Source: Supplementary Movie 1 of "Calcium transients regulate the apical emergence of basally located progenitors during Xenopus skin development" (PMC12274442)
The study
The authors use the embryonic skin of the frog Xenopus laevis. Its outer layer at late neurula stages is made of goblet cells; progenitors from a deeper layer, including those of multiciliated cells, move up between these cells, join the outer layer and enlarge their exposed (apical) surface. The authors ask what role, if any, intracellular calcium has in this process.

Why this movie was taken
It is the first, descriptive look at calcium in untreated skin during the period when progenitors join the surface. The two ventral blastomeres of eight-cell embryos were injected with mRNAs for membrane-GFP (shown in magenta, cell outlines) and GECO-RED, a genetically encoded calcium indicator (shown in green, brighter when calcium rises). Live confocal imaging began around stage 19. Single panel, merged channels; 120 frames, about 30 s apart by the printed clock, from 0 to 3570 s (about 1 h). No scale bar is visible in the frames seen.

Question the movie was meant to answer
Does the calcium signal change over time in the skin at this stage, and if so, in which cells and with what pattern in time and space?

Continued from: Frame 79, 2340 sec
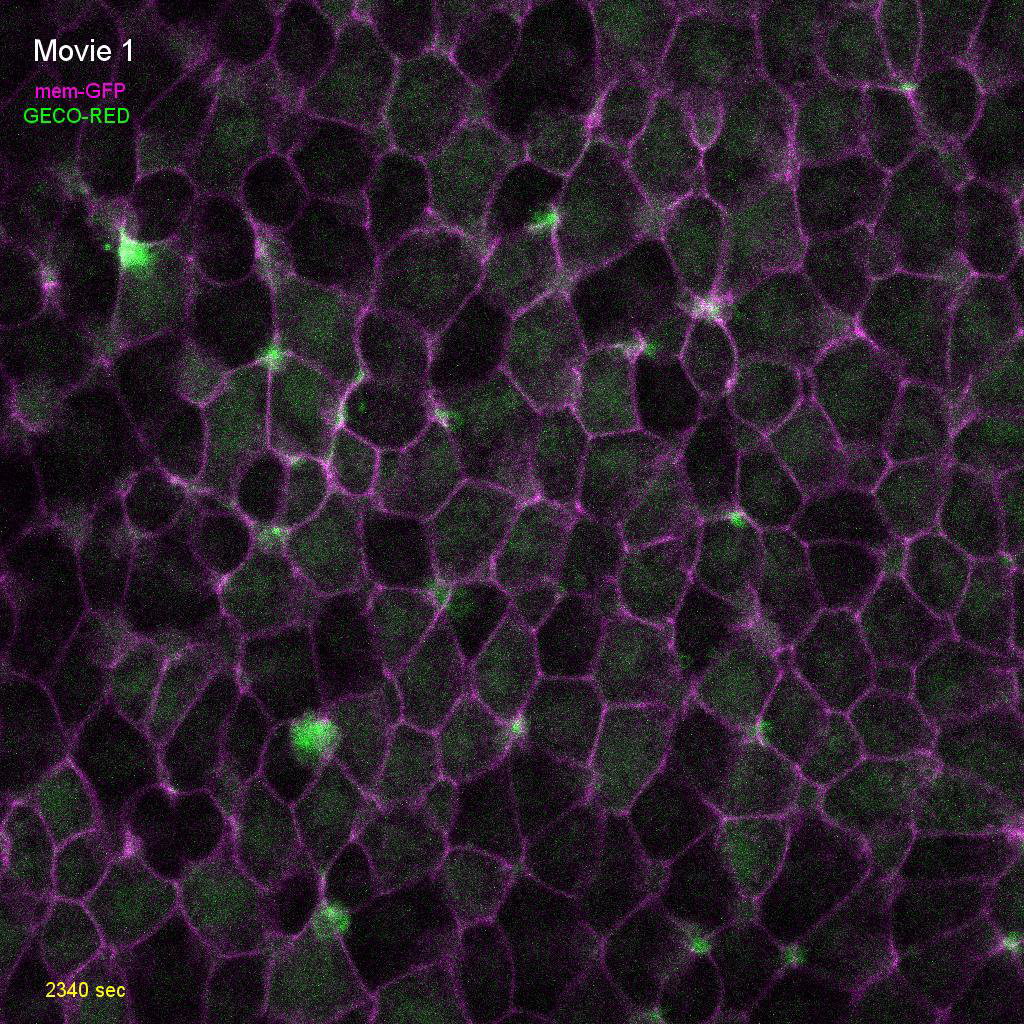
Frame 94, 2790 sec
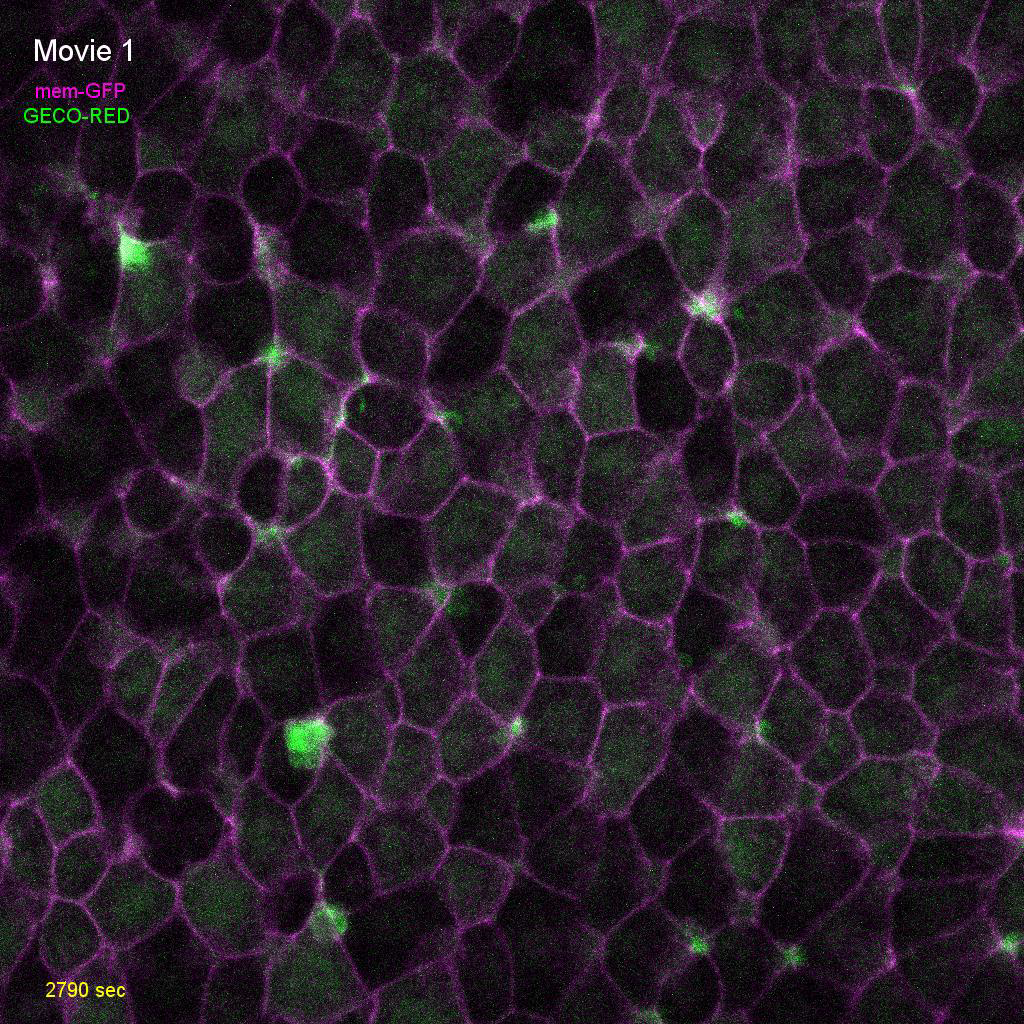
Several vertex cells now raise calcium together. At 2520 s at least four, spread along one corner of the tissue, brighten within the same 30 s by about 15–50%, then decay over two to five minutes, while their membranes and the goblet cells between them stay steady. A deep-layer cell on the opposite flank flashes in the same frame. The near-simultaneity suggests a shared trigger or fast signalling between cells, although chance is not excluded, and no travelling front is resolved.

The broad cell beside a dark goblet cell climbs by a further third between 2340 and 2550 s, then holds. Its outline becomes more angular and crisp while the goblet outlines around it barely shift, so a sustained calcium rise, perhaps with the cell body pressing closer to the surface, would fit. At a membrane-rich goblet vertex, GECO-RED also strengthens from about 2550 s and stays up. The strengthened vertex cell on the flank stays bright; just beyond it, a patch lights at 2400 s and is largely gone by 2430 s, where one had flashed at 30–60 s, so that site fires repeatedly.

The pinched goblet cell now has a complete membrane between its daughters, so it has divided without a cell-wide calcium rise. No cell clearly opens an apical surface within the goblet sheet.

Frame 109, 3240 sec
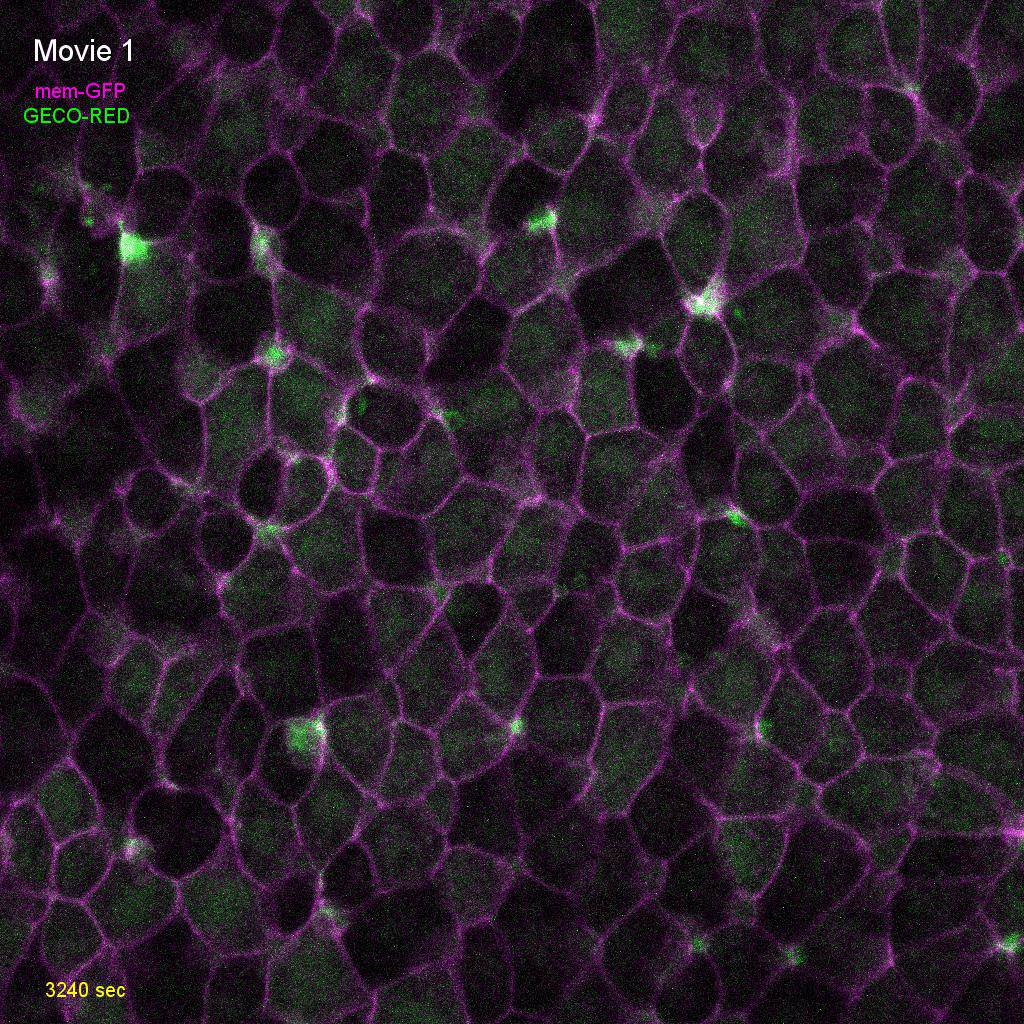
The long-lived calcium rise in the broad, angular cell is now ending. After building for about 20 minutes and holding near its peak for about 10, its GECO-RED slips from about 3150 s and then drops steeply, to less than two thirds of its plateau by 3240 s. The cell's profile and membrane-GFP patch remain in place, so falling calcium is likelier than sinking, bleaching or lost reporter. A slow build followed by a fall within about two minutes suggests sustained entry or release gave way to clearance, although the calcium source is still unknown. Another vertex cell on this flank also loses much of its signal, between 3000 and 3090 s, out of step with the first.

At the membrane-rich vertex beside the dark, rounded goblet cell, a diffuse GECO-RED patch flares at 3000 s and is gone by 3030 s, and a compact signal then builds at the vertex. The flare and the later signal may belong to different cells.

Other vertices are rising: one membrane-rich vertex farther into the sheet climbs to about 3000 s and stays high, broader than before, and its neighbour starts to brighten. Goblet cells hold steady, so focus is an unlikely cause. The strengthened vertex cell on the flank stays bright, no wave appears, and no progenitor clearly expands its apical surface.

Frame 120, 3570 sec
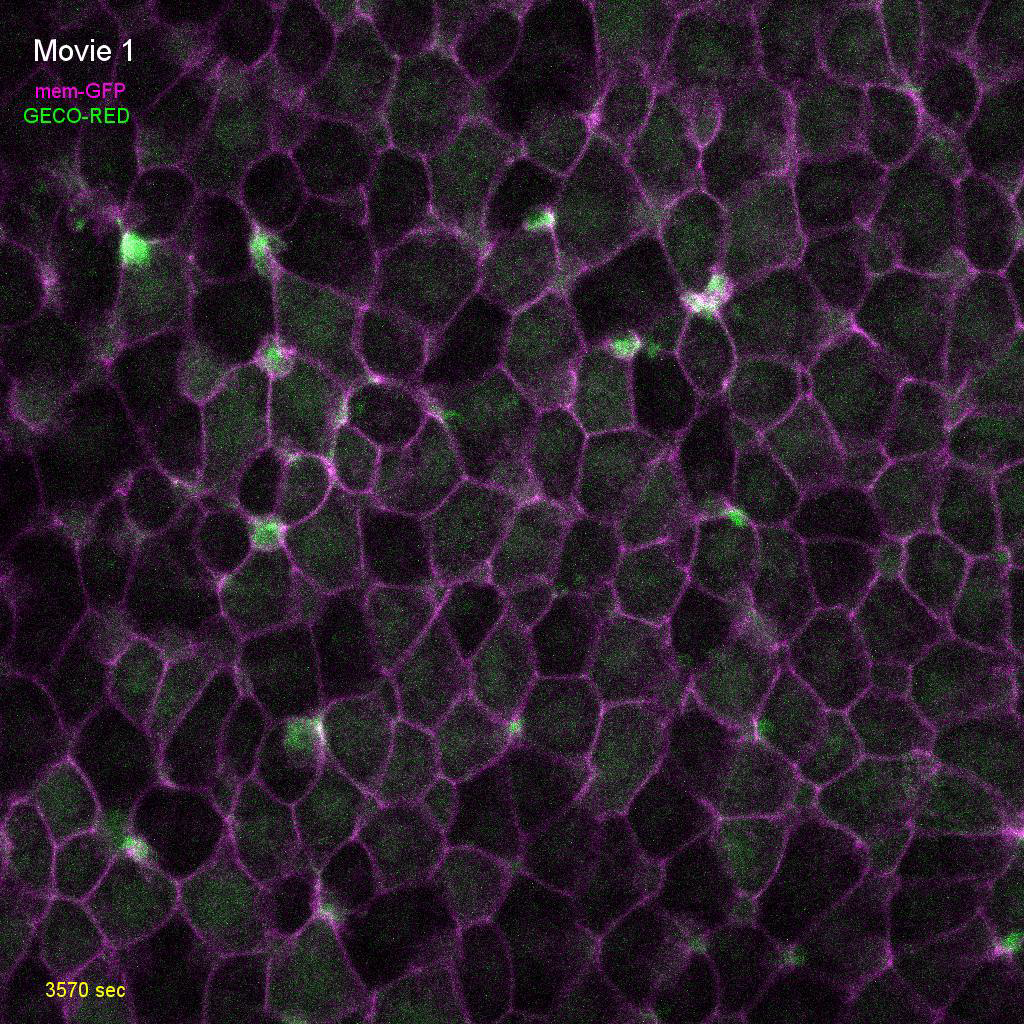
Calcium is rising again at several goblet vertices as the hour ends. At the vertex that fired repeatedly earlier, GECO-RED builds in bursts from about 3360 s, and by 3570 s it fills a rounder, broader profile with a membrane-GFP rim. Two vertices in line with it also show compact, rimmed profiles, one of them brightening, and a membrane-rich vertex elsewhere holds a high signal in two adjoining lobes while its neighbour keeps strengthening. Steady goblet cells make a change of plane unlikely, so these are probably progenitors wedging up between goblet cells with raised calcium, although more cell body in the plane would also add signal. Beside the dark, round goblet cell, the vertex that flared at 3000 s brightens again at 3510–3570 s, with a diffuse patch next to it, so this site can fire repeatedly.

The broad, angular cell stays at about half its plateau after its drop.

Over the hour, calcium changed mainly in vertex and deep-layer cells, as brief flashes, irregular repeats and slow rises or falls. Most were independent, but one group rose together at 2520 s. Goblet cells showed no cell-wide rise through division; only the first two minutes hinted at a local spread among them. No cell clearly completed apical expansion, so a role in insertion remains untested here.

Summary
Xenopus embryonic skin is a goblet-cell sheet into which deeper progenitors climb, usually at vertices, before expanding an apical surface. At 0 sec GECO-RED was strongest in small vertex cells, probably arriving progenitors, and low and uneven in goblet cells. Over the hour, calcium changed mainly in vertex and deep-layer cells. Some flashed for about a minute or less, often repeatedly: one vertex cell fired at 690, 840, 900, 1320 and 2220 s, and one site near an edge at 0, 390–450, 1140–1170, 2400–2430 and 3240–3270 s. Others changed slowly. A broad cell flashed at 870 s, climbed from about 1320 s to a plateau at 2550 s, then fell by about half around 3240 s; a compact flank cell dimmed by 2130 s as the vertex beside it brightened; and about a third of the vertex cells bright at the start lost 30% or more of their signal by 1500 s. At 2520 s at least four vertex cells rose together. By 3570 s several vertices were bright again, some with membrane-rimmed, rounded profiles. Release or entry followed by clearance would explain such rises; the source is not shown here. Several goblet cells divided without a cell-wide rise. No progenitor clearly completed apical expansion.

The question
Mostly answered for pattern, not for cell type. The calcium signal does change: vertex and deep-layer cells brighten and fade while neighbouring membranes hold still. The broad cell shows this best, as do vertices bright at 0 s, dim through mid-movie and bright at 3570 s. Changes range from under a minute to tens of minutes. Most are asynchronous, but the joint rise at 2520 s and a staggered brightening around the compact cell at 30–120 s, including adjoining goblet profiles, show that neighbours can change together; no wave crosses the sheet. Cell identity is unconfirmed without a progenitor marker, but in the paper's Movie 2, where the reporter is driven in multiciliated cells, one labelled cell flashes five times in about 24 minutes, and at stages 21–22 most bursts occur in multiciliated cells [PMC11942550]. GECO-RED is not ratiometric, one flank slowly dimmed and recovered in one step at 2340 s for optical reasons, and 30 s sampling misses fast events. Any role in insertion is untested.

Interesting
First, goblet cells divided without a visible cell-wide calcium rise, yet in two of them a small GECO-RED spot formed at the indentation (near the opposite flank by 1500 s, and in the cell that pinched at 2310 s). Confidence is low: the spot may be local calcium, gathered cytoplasm or a neighbouring progenitor, and dark cells may hold little reporter. A ratiometric indicator with z-stacks at faster frame rates would test it.

Second, individual sites fire repeatedly at irregular intervals of one to about twenty minutes, and some vertices brighten again as rimmed profiles appear, which may mean one progenitor fires repeatedly as it inserts. Confidence is high that sites repeat, moderate that the same cell does, low for the link to insertion. Progenitor-specific labelling with z-stacks over several hours could link each rise to apical area.

Third, some cells may be coupled: four or more vertices rose together at 2520 s, and the flank vertex strengthened from about 2010 s as the adjacent compact cell faded. This could be signalling between cells, a shared trigger or coincidence. Confidence is low. Faster imaging would show any order, and blocking gap junctions or ATP signalling would test communication.

